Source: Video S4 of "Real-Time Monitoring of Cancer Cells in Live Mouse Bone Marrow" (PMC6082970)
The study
The authors set up two windows for two-photon imaging of bone marrow in live, anaesthetised mice, one over the skull (calvarium) and one using a donor femur, opened and transplanted under a dorsal skin chamber. They film cancer cells that reached the marrow after tail-vein injection, together with host cells.

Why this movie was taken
It is used to follow mouse Pan02 cancer cells in the marrow. The caption calls them Pan02-RFP; the matching figure calls them Pan02-CMPTX (red-labelled). Green should be GFP host myeloid cells (CX3CR1-GFP or LysM-GFP mouse; which is not stated). Blue is probably second harmonic signal, but the colour key is not given. The matching figure concerns the femur graft, but the caption does not name the window. Video numbering differs between text and captions, so the identification is not certain. Single panel; printed clock 00:00:00 to 01:59:00, 120 frames, about 1 min apart. Scale bar 50 µm.

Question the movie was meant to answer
How do labelled cancer cells behave over time in the marrow, in position, shape and movement, relative to the surrounding cells?

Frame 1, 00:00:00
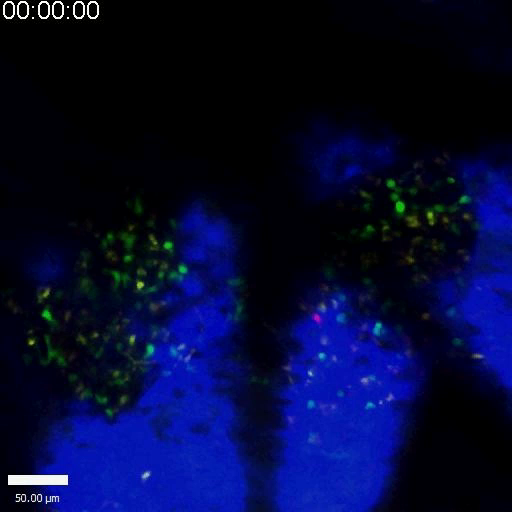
This is bone marrow in a living mouse: mineralised bone encloses soft pockets where blood cells form, mature and leave through thin-walled sinusoids. Those vessels also let circulating tumour cells arrest and sometimes cross into the tissue. Pan02 pancreatic cancer cells were injected into the tail vein, and the two hours ahead test whether a cell that reached the marrow stays put, changes shape or migrates, and how the host myeloid cells behave around it.

Bone collagen, the likely source of the second harmonic signal, forms broad plates around two marrow pockets, each roughly 100–200 µm across. GFP myeloid cells crowd these pockets, some round and some elongated, as expected where such cells are made and stored. Scattered GFP cells also overlie the bone signal, probably in marrow just above or below it in the optical section. The dark strip between the plates could be a vascular channel, a suture or a gap; vessels are unlabelled.

One compact, strongly red-labelled body, under 10 µm long, lies at the bone margin below the right pocket. It is the best Pan02 candidate, though small enough to be a partial section or a fragment. The many dimmer bodies with mixed signal are probably autofluorescent cells or phagocytes holding label. Movement cannot yet be judged.

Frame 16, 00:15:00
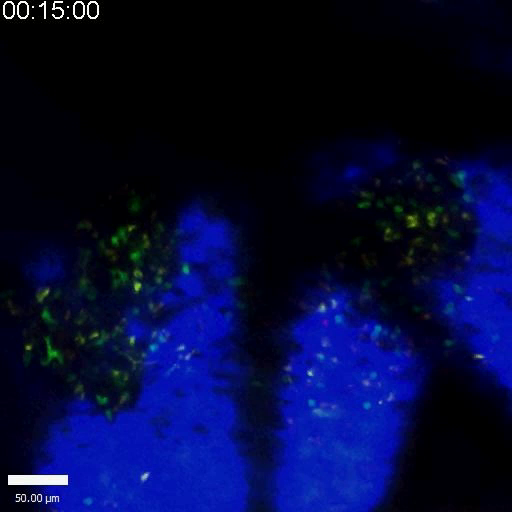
The marrow's myeloid cells separate into a mobile and a settled population. In the right pocket, the round GFP cells along the upper side rearrange within two to three minutes, and the brightest have faded or left by 15 minutes. The mixed-signal bodies beside them hold their places, so sideways tissue drift cannot explain the rearrangement. These round cells are probably monocytes or neutrophils crawling through marrow or along a sinusoid; without a vessel label, slow transport by blood remains possible. In the left pocket, a branched GFP cell stays anchored, as expected of a resident macrophage.

The Pan02 candidate fades smoothly from the start, losing about half its signal by 5 minutes while its visible centre drifts 6–7 µm, roughly 1 µm/min. A faint spot, about a third as bright, then stays almost in place to 15 minutes. The cell may be creeping slowly out of the imaged depth, leaving its edge or a dimmer neighbour visible. The upper bone patch also changes, so a slow focus shift may contribute. Neither cancer-cell migration nor death is established.

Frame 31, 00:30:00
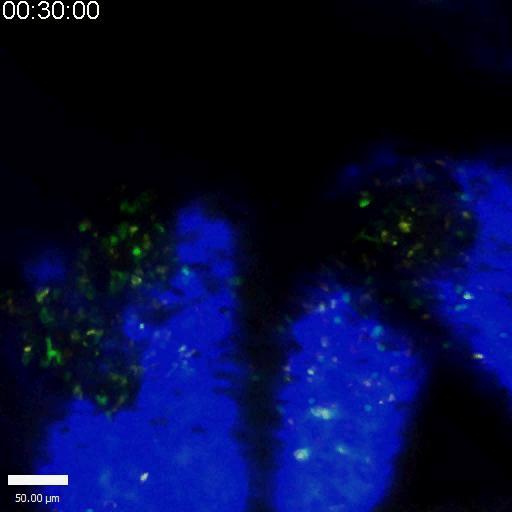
The imaged layer of marrow probably shifts slowly in depth here, so cells seem to come and go without necessarily travelling. The upper bone patch changes shape while mixed-signal bodies in the right pocket hold their lateral positions but fade unequally. Round GFP cells there thin out mainly after about 20 minutes. One GFP cell at the pocket's edge stays put and brightens, and a slender branched cell resolves beside it by 28 minutes, probably a resident macrophage or similar cell entering focus. Depth change may therefore also explain some of the fading I earlier credited to mobile round cells.

Over the lower bone plate, a mixed-signal body brightens steadily where it was already faintly visible; another appears deeper in the plate from about 25 minutes. These could be marrow phagocytes, autofluorescent cells or label-bearing tumour cells, but their signal is not selectively red. At the right bone margin, GFP cells do rearrange between 18 and 25 minutes, compatible with crawling. No strongly red Pan02 candidate reappears, so cancer-cell movement remains unproven.

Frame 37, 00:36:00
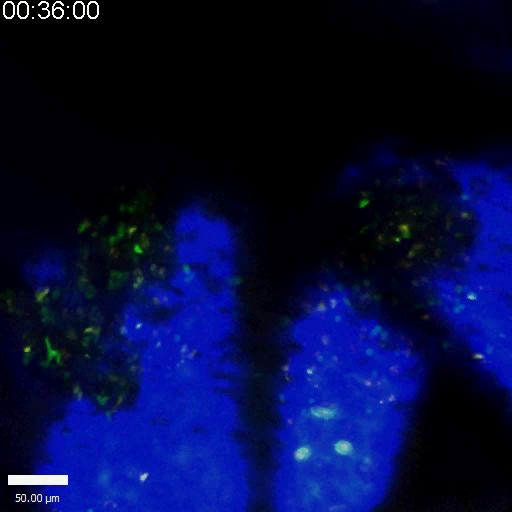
The layer in view is probably still sliding in depth, now bringing cells embedded in or lying just beneath the lower bone plate into focus. A body that was faint at 30 minutes brightens in place, mainly from about 34 minutes, into an oval about 15 µm long. Its neighbour stays bright, while a third, elongated body loses its brightest spot and becomes a cleaner ellipse. None travels. Their size, spacing and position make autofluorescent osteocytes in their lacunae a plausible addition to my earlier list, although phagocytes or label-bearing Pan02 cells in marrow at another depth remain possible; their signal is still not selectively red.

In the left pocket, the branched GFP cell keeps its footing with only slight changes in its arms, supporting a resident macrophage. A round GFP cell above it becomes wedge-shaped while moving barely 2–3 µm, perhaps an actin-driven shape change without migration, or a different slice through the same cell. The slender cell in the right pocket fades again, as depth drift would predict. No Pan02 cell can be followed.

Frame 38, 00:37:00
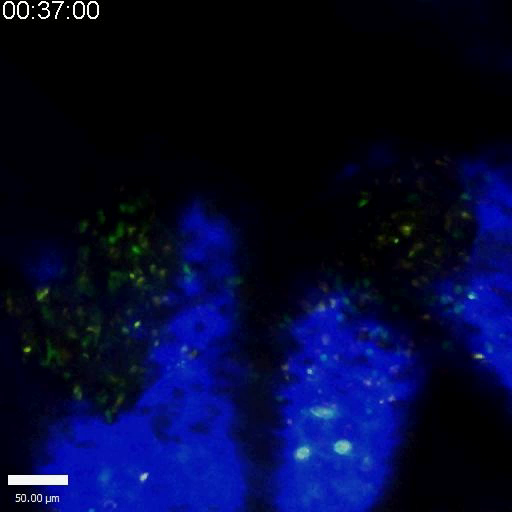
The marrow in view abruptly loses part of its depth within this minute, after the earlier slow drift. Bone signal withdraws by tens of micrometres along the left pocket, thins beside the right one, and opens dark gaps about 10–20 µm wide in the left plate. Signal falls over most of the field and almost no new cell appears, as if a slab were removed from one face of a thick, projected stack rather than one thin slice exchanged for another. Osteoclasts take hours to days to excavate bone, so this is not resorption. The gaps are probably osteocyte lacunae or small vascular canals.

Most bright cells near the retreating edge keep their places. One body that looked whitish against bone now appears yellow-green, so overlying bone had contributed to its signal. It probably sits in marrow beneath or above the bone, and remains an autofluorescent cell or phagocyte candidate.

The branched GFP cell drops to about half its brightness in place, and the wedge-shaped cell becomes dimmer and more compact, now favouring a change of depth over actin-driven reshaping. The three bright ovals in the other plate barely change, so most of their thickness remains in view. No selectively red Pan02 cell emerges.

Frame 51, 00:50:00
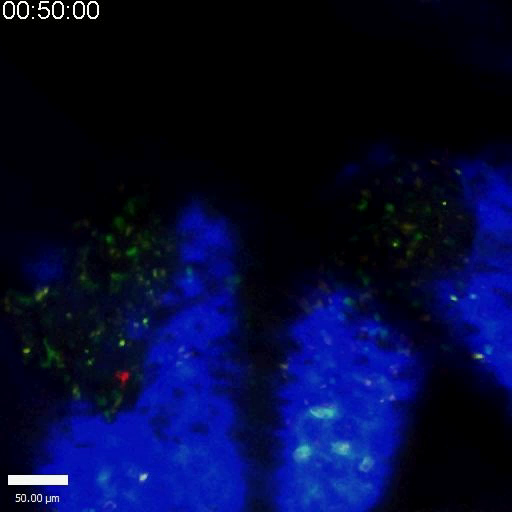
A strongly, selectively red-labelled cell enters the imaged marrow of the left pocket, faint at 42 minutes and bright by 43, making it the best Pan02 candidate since the start. It is about 10–12 µm across. By 46 minutes it has shifted roughly 10–12 µm toward the bone, then it stays within about 5 µm while changing from oblong to pointed, compact and irregular. Bone and neighbouring cells hold position, so tissue drift does not explain the shift. The cell may have crawled into view or been carried in by blood and lodged; its centre then moves about 4 µm/min on average.

A host phagocyte carrying tumour dye also remains possible. In mouse marrow, GFP-positive granulocytes that ate fragments of red-dyed stem cells crawled away carrying the dye (PMC3625565). This cell shows little or no GFP, so a GFP-expressing phagocyte is less likely, though a GFP-negative leukocyte is not excluded. Nothing links it to the first candidate.

Nearby, two small GFP-bright cells shift in opposite directions until about 44 minutes, then settle, consistent with patrolling myeloid cells that pause. Neither visibly contacts the red cell. In the other bone plate, the oval bodies change in brightness without travelling, so some depth drift probably continues there.

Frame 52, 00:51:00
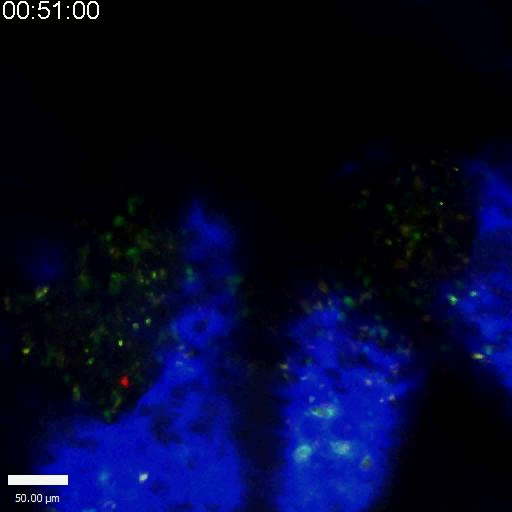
The marrow in view loses a further part of its depth within this minute. Bone signal draws back roughly 15 µm along the left pocket and beside the right one, far too fast for osteoclasts, and again almost no new cell appears. In the left plate, a dark spot already faintly present becomes a hole about 12 µm wide ringed by bone, probably a small vascular canal or an osteocyte lacuna. Mixed-signal bodies nearby keep their places, so there is little sideways drift.

Two oval bodies in the other plate lose brightness at their cores but keep their outlines. Bone or cell signal that lay over the cores has been removed, which fits cells seated in cavities within bone, modestly favouring osteocytes.

The red Pan02 candidate keeps nearly all its brightness while most of the field dims, so it lies mainly within the depth that remains. It becomes more compact as its centre shifts 4–5 µm toward the lower bone while neighbours barely move. It may be pulling in a protrusion and creeping, but losing part of an irregular cell from view could look the same. The branched GFP cell nearly vanishes, probably because it lay in the lost depth.

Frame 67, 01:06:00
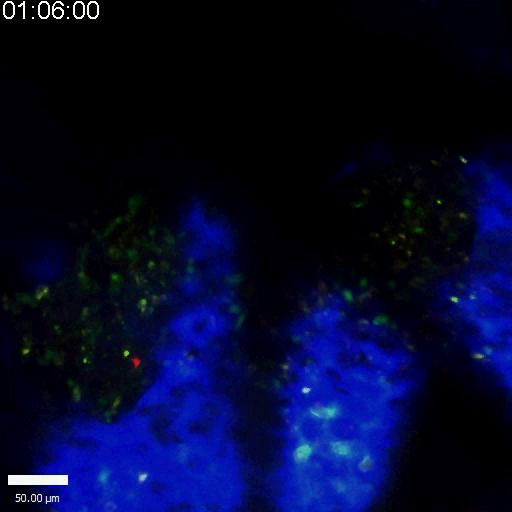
The red-labelled Pan02 candidate is now moving through the left marrow pocket, and creeping is favoured over the depth explanation I allowed at 51 minutes. Bone cavities keep their outlines and positions, while the cell covers about 75 µm of path for a net shift of only about 19 µm. It advances until 56 minutes, steps back slightly, moves up the pocket by 64 minutes, then turns back toward the bone. These reversals and its changing compact, angular shape suggest amoeboid crawling more than steady flow, though jostling in a vessel remains possible. It averages about 5 µm/min, with single steps up to about 10 µm. Leukocytes crawl in this way, neutrophils at up to 30 µm/min elsewhere, and metastatic cancer cells also use amoeboid migration (PMC9869768), so speed alone does not identify it.

It meets a small yellow-green body, probably a myeloid cell, at 61 minutes, stays against it, and overlaps it at 64–65; by 66 they are separate but close. This could be several minutes of contact or passage at different depths; no engulfment is visible. A bright mixed-signal body appears over the other bone plate by 54 minutes and stays.

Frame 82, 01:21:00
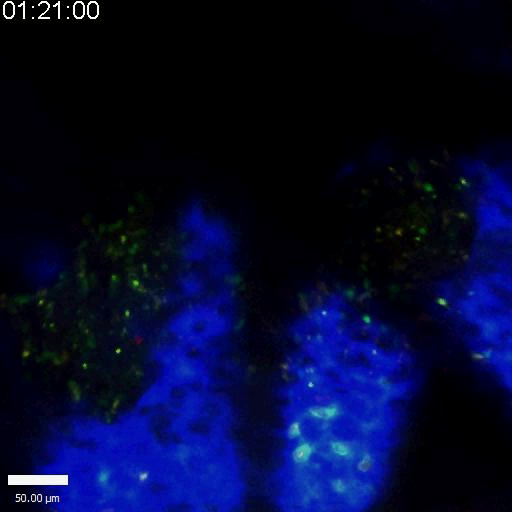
The red-labelled Pan02 candidate keeps creeping in the left pocket in a stop-and-go fashion. It stays nearly still until 69 minutes, edges toward the bone as a dim, narrow shape at 71, then advances about 15 µm along the bone margin as a bright, compact body by 74. It pauses, turns about 15 µm back into the marrow by 78, and fades from 80. Bone cavities hold position, so the cell is moving, and its fading more likely reflects leaving the imaged depth than dying or losing label. Turns and pauses still favour amoeboid crawling. The mean of roughly 4 µm/min and a visible width of only 7–10 µm keep a leukocyte carrying dye plausible.

The yellow-green body it met earlier hardly moves. The candidate leaves it after 66 minutes, reaching more than 20 µm away at the bone margin, then comes back and lies against it again at 79 before parting. This second approach could be renewed contact or simply a crowded path; neither meeting shows lasting adhesion or engulfment.

The bright body over the other plate shifts about 10 µm by 71–72 minutes, dims as it returns, then brightens again, while the neighbouring ovals remain fixed. It is probably a mobile myeloid cell rather than an osteocyte.

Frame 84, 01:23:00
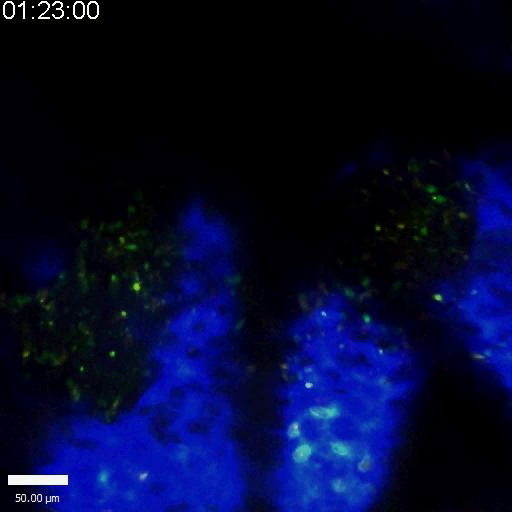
The red-labelled Pan02 candidate creeps almost entirely out of the imaged depth of the left pocket. By 82 minutes it has dimmed and shifted about 6 µm farther from the bone, continuing its turn into the marrow, and by 83 only a barely detectable trace remains at the same place. Bone cavities and the ovals in the other plate hold their places, and nearby host cells stay visible, so movement in depth is likelier than a focus jump. Neither death nor engulfment is visible.

Host cells remain active meanwhile. A yellow-green body near the fading cell moves about 5 µm away from the bone, mostly in the last minute. A bright one beside the right bone plate shifts a similar distance and rounds up from an elongated shape, as a crawling myeloid cell would when it retracts its tail, though a change in depth could look similar. A small body over the lower bone plate moves about 5 µm in another direction, which argues against shared tissue drift.

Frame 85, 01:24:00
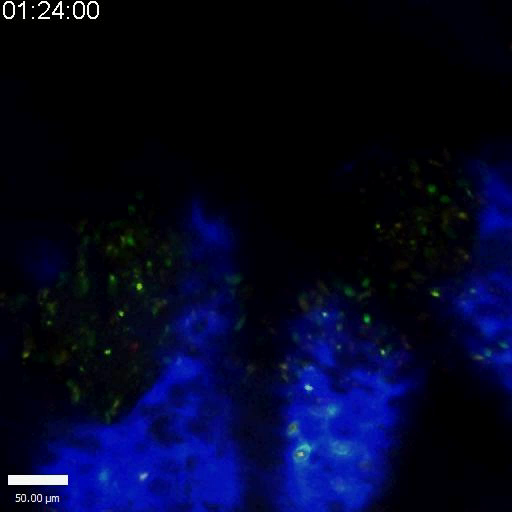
The marrow in view loses depth a third time, yet a faint, selectively red body about 5–7 µm across brightens in the left pocket, roughly 10 µm from the trace seen at 83 minutes. It is probably the Pan02 candidate returning. Because this step mainly removes signal, the cell's own movement back into the remaining depth is a likelier cause than the step itself. That supports departure in depth over death or label loss, although a second labelled cell could look the same. Bone signal thins over tens of micrometres along the left pocket and over the upper end of the lower plate within one minute, far too fast for resorption.

The plate's ovals stay in place but reveal internal structure. One becomes a rim around a darker zone with a small bright core, another fades to a faint ring, and the elongated one keeps only one end. An osteocyte in its lacuna could give this pattern, as could a phagocyte with bright granules.

Two yellow-green bodies in the left pocket shift about 2–4 µm in opposite directions, so host cells probably keep crawling.

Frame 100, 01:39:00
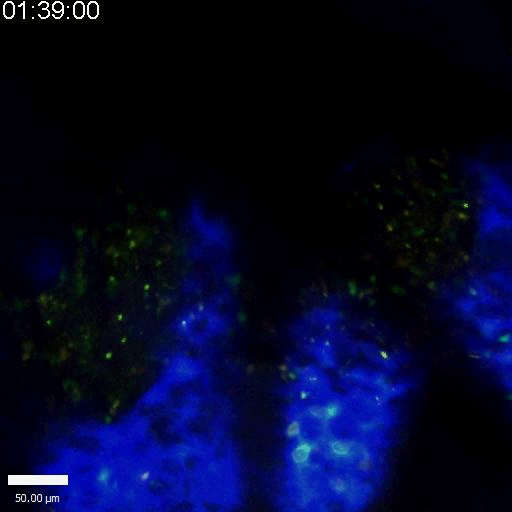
The red-labelled Pan02 candidate resumes creeping in the left pocket, then slips almost out of the imaged depth again. It brightens and turns angular while stepping about 7 µm toward the lower bone by 86 minutes, back by a similar distance at 88, then sideways at 89. It advances about 13–15 µm toward the bone by 92, already dimmer. At about 5 µm/min with turns, this matches its earlier motion, supporting the same cell at both appearances, though tumour identity stays unproven. From 93 minutes only a weak trace lies farther toward the bone margin, moving little.

Host cells keep turning over. Round GFP cells in the right pocket and above the lower plate vanish by 89 minutes, while one beside that plate is bright only around 96; these probably cross the imaged depth by crawling or in blood. A yellow-green cell at the plate's edge brightens from 91 minutes, creeps about 13 µm by 96–97, then begins to turn back, as a crawling leukocyte might.

The plate's ovals, 14–24 µm long, stay fixed and become brighter rims around dimmer centres, while one bright core fades. Cytoplasm around a nucleus would look like this. However, faint strands join them around two rounded unlabelled spaces, about 20–27 µm across. Cells lining such spaces, perhaps fat cells or small vessels, fit as well as osteocytes do.

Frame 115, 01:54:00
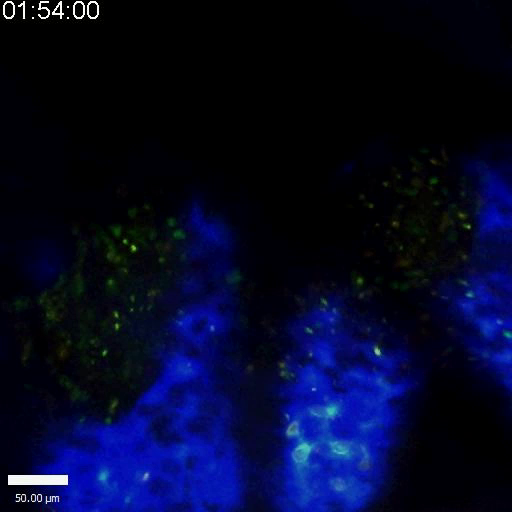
The marrow's host cells keep moving while no labelled tumour cell can be followed. A weak, selectively red trace near the left pocket's bone margin moves about 6 µm closer to the bone and brightens to a spot about 5 µm across at 102 minutes, then is nearly gone by 104. It may be the Pan02 candidate lying just outside the imaged depth, but is too faint to track reliably.

A round GFP cell comes into view beside the left pocket's bone by 100 minutes, slides about 10 µm along it and lengthens by 106–109, then stays and dims, as a crawling monocyte or neutrophil might. Over the lower plate, a bright body travels roughly 12 µm toward the ovals between 102 and 106 minutes, pauses there, still bright, to 112, then moves a similar distance along their edge by 114 as it dims. Yellow-green bodies in the left pocket mostly wander a few micrometres and return, more like tethered or crowded cells than migrating ones.

Small bright bodies change position around the rim of the left plate's cavity, ending on its opposite side. That modestly favours a canal carrying mobile cells over a lacuna. The ovals stay fixed.

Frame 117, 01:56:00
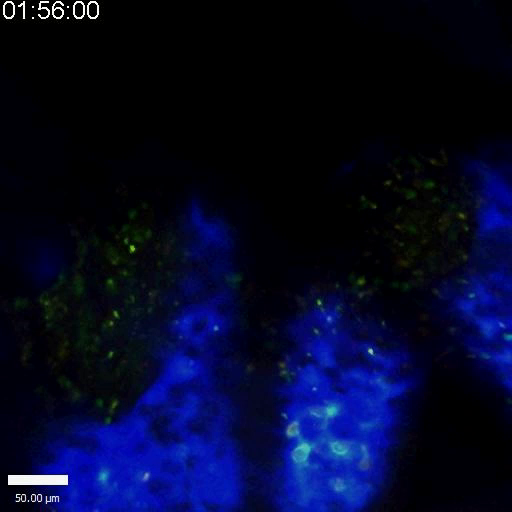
Host myeloid cells keep crawling through the marrow while no labelled tumour cell can be followed. The bright body over the lower bone plate moves about 6 µm at roughly 3 µm/min and becomes more compact, as a leukocyte would when it draws in its trailing end; a changing depth could also explain the shape. In the left pocket, two yellow-green bodies shift about 5 µm in opposite directions while the bone cavity holds position, so tissue drift cannot explain them.

Two round GFP cells beside the left pocket's bone dim at 115 minutes and are lost by 116. They probably leave the imaged depth by crawling or in blood, though slight depth drift could contribute.

The ovals stay fixed, and one now shows a more complete rim, still compatible with an osteocyte. A faint red trace persists near the left bone margin, within about 5 µm of the spot seen at 102 minutes. It may be the Pan02 candidate resting at the limit of the imaged depth, but it is too weak to count as its return.

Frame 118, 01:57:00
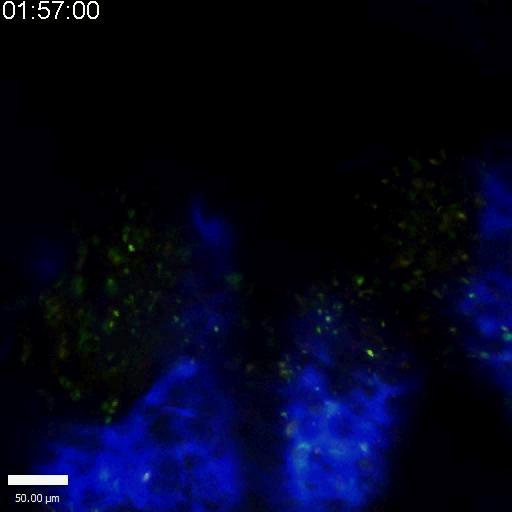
The marrow in view loses depth a fourth time, 33 minutes after the last step just as that one followed the second, a regularity that points to the imaging rather than the tissue. Bone signal withdraws by roughly 40–60 µm from the upper lower plate and around the left plate's cavity within one minute, far too fast for resorption. Several small bodies there stay in place and look greener without overlapping bone signal, including the bright body that was crawling over the lower plate. These cells probably lie in marrow beside or beneath sloping bone, rather than inside it.

The cavity loses its bony ring, and its surroundings now merge with the left pocket. This modestly strengthens the case for a vascular canal or marrow opening over an osteocyte lacuna.

The ovals lose about half their brightness and their sharp rims dissolve into diffuse patches at nearly the same sites. They therefore lay largely in the depth just removed, together with the lost bone, which is compatible with osteocytes or cells lining cavities in bone, though phagocytes remain possible. A tiny pinkish speck among them is too small to identify as Pan02. The faint red trace at the left bone margin survives the step, so it lies in the remaining depth, but it is still not trackable.

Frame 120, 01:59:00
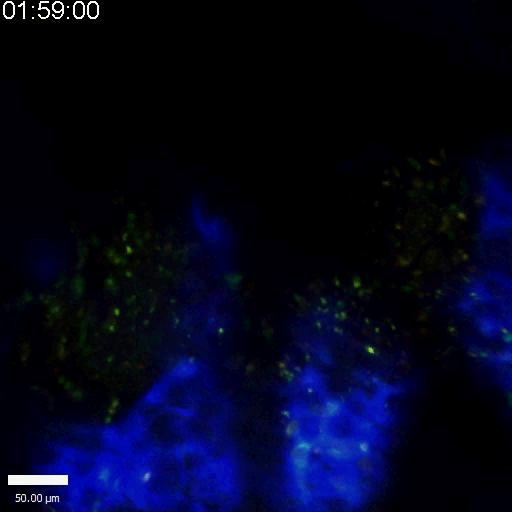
Host cells keep crawling in the marrow as the movie ends, now at a nearly constant depth, since the bone outlines hold. A small cell over the bone beside the left pocket shifts about 4 µm toward the dark strip, mostly in the first minute, while one over the lower plate moves about 6 µm the opposite way. Drift cannot explain both. Small GFP cells over that plate's upper end also rearrange, probably myeloid cells in marrow next to the bone. The brightest body there, crawling two minutes ago, lengthens briefly, then becomes compact again within 2–3 µm of its place, like a leukocyte pausing.

The ovals remain fixed, and the pinkish speck among them neither moves nor grows. No trackable Pan02 candidate returns; only a faint red trace stays at the left bone margin. Over the two hours, the main candidate made turning, stop-and-go excursions in the left pocket at about 4–5 µm/min, met the same small host cell twice, and showed no visible division, lasting contact or engulfment. It lacked clear GFP, which makes a GFP-expressing phagocyte less likely. Whether it was a tumour cell or another leukocyte carrying dye stays open, as does its fate outside the imaged depth.

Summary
Bone marrow houses blood-forming cells in soft pockets within bone, and circulating tumour cells can lodge there. GFP host cells here include mobile round cells, probably monocytes or neutrophils, and a branched cell that held its place in the left pocket until about 50 minutes, probably a macrophage. A compact tumour-labelled body at the bone margin faded steadily, losing half its signal by 5 minutes. A second candidate entered the left pocket at 42–43 minutes and crept with pauses and turns until it all but left the imaged depth at 82–83. A faint, probably identical cell appeared at 84 minutes, moved toward bone by 92, and left only a weak trace near the bone margin. Nearby host cells moved in different directions while bone cavities stayed fixed, so sideways drift cannot explain their crawling. Bone signal retreated in steps at 37, 51, 84 and 117 minutes, far too fast for resorption. Each step removed signal and added almost no new cells, probably because a projected stack lost depth at one face; this accounts for some cells' loss.

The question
The movie answers partly. The best candidate changed between compact, pointed and angular shapes and moved about 4–5 µm/min on average over its active stretches, with pauses and reversals; between 43 and 81 minutes it travelled about 165 µm for a net shift near 35 µm. It met a small host cell at 61–65 minutes, left, and approached the same cell again at 79, without visible lasting contact or engulfment. The 01:21 frame shows it fading beside the bone; the opening candidate, in the 00:00 frame, cannot be linked to it. No trackable candidate remains at 01:59. Identity is unproven: it shows no clear GFP, against a GFP-expressing phagocyte, but a GFP-negative leukocyte carrying tumour dye could look alike. Depth steps and the absent vessel label leave fate and location inside or outside vessels unresolved.

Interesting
1. The candidate's turning, stop-and-go movement resembles a leukocyte's. It could be an amoeboid tumour cell or a host cell that took up label. In marrow given red-dyed stem cells, GFP-positive granulocytes crawled away carrying dyed debris (PMC3625565); this cell's lack of clear GFP argues against that version, but I cannot favour tumour cell or GFP-negative leukocyte firmly. Test with a genetically encoded nuclear tumour reporter, CD45 labelling and injection of killed dyed cells.

2. Fixed ovals in the lower bone plate, 14–24 µm long, brighten by 37 minutes, and some show rims around dimmer centres by 99. They could be osteocytes whose cytoplasm surrounds a nucleus, but faint strands join them around two rounded spaces 20–27 µm across, so cells lining fat cells or vessels are as likely. Confidence is low. Test with depth stacks, an osteocyte reporter, lipid and vessel labels, and uninjected mice to measure autofluorescence.

3. Small bodies changed position around a cavity in the left plate during 99–114 minutes, and its bony ring vanished at 117. It may be a canal or marrow opening that cells pass through; vessels crossing bone have been proposed to carry marrow myeloid cells in mouse skull bones (PMC9555619). Confidence is low to moderate. Test with fluorescent dextran and rapid depth stacks.

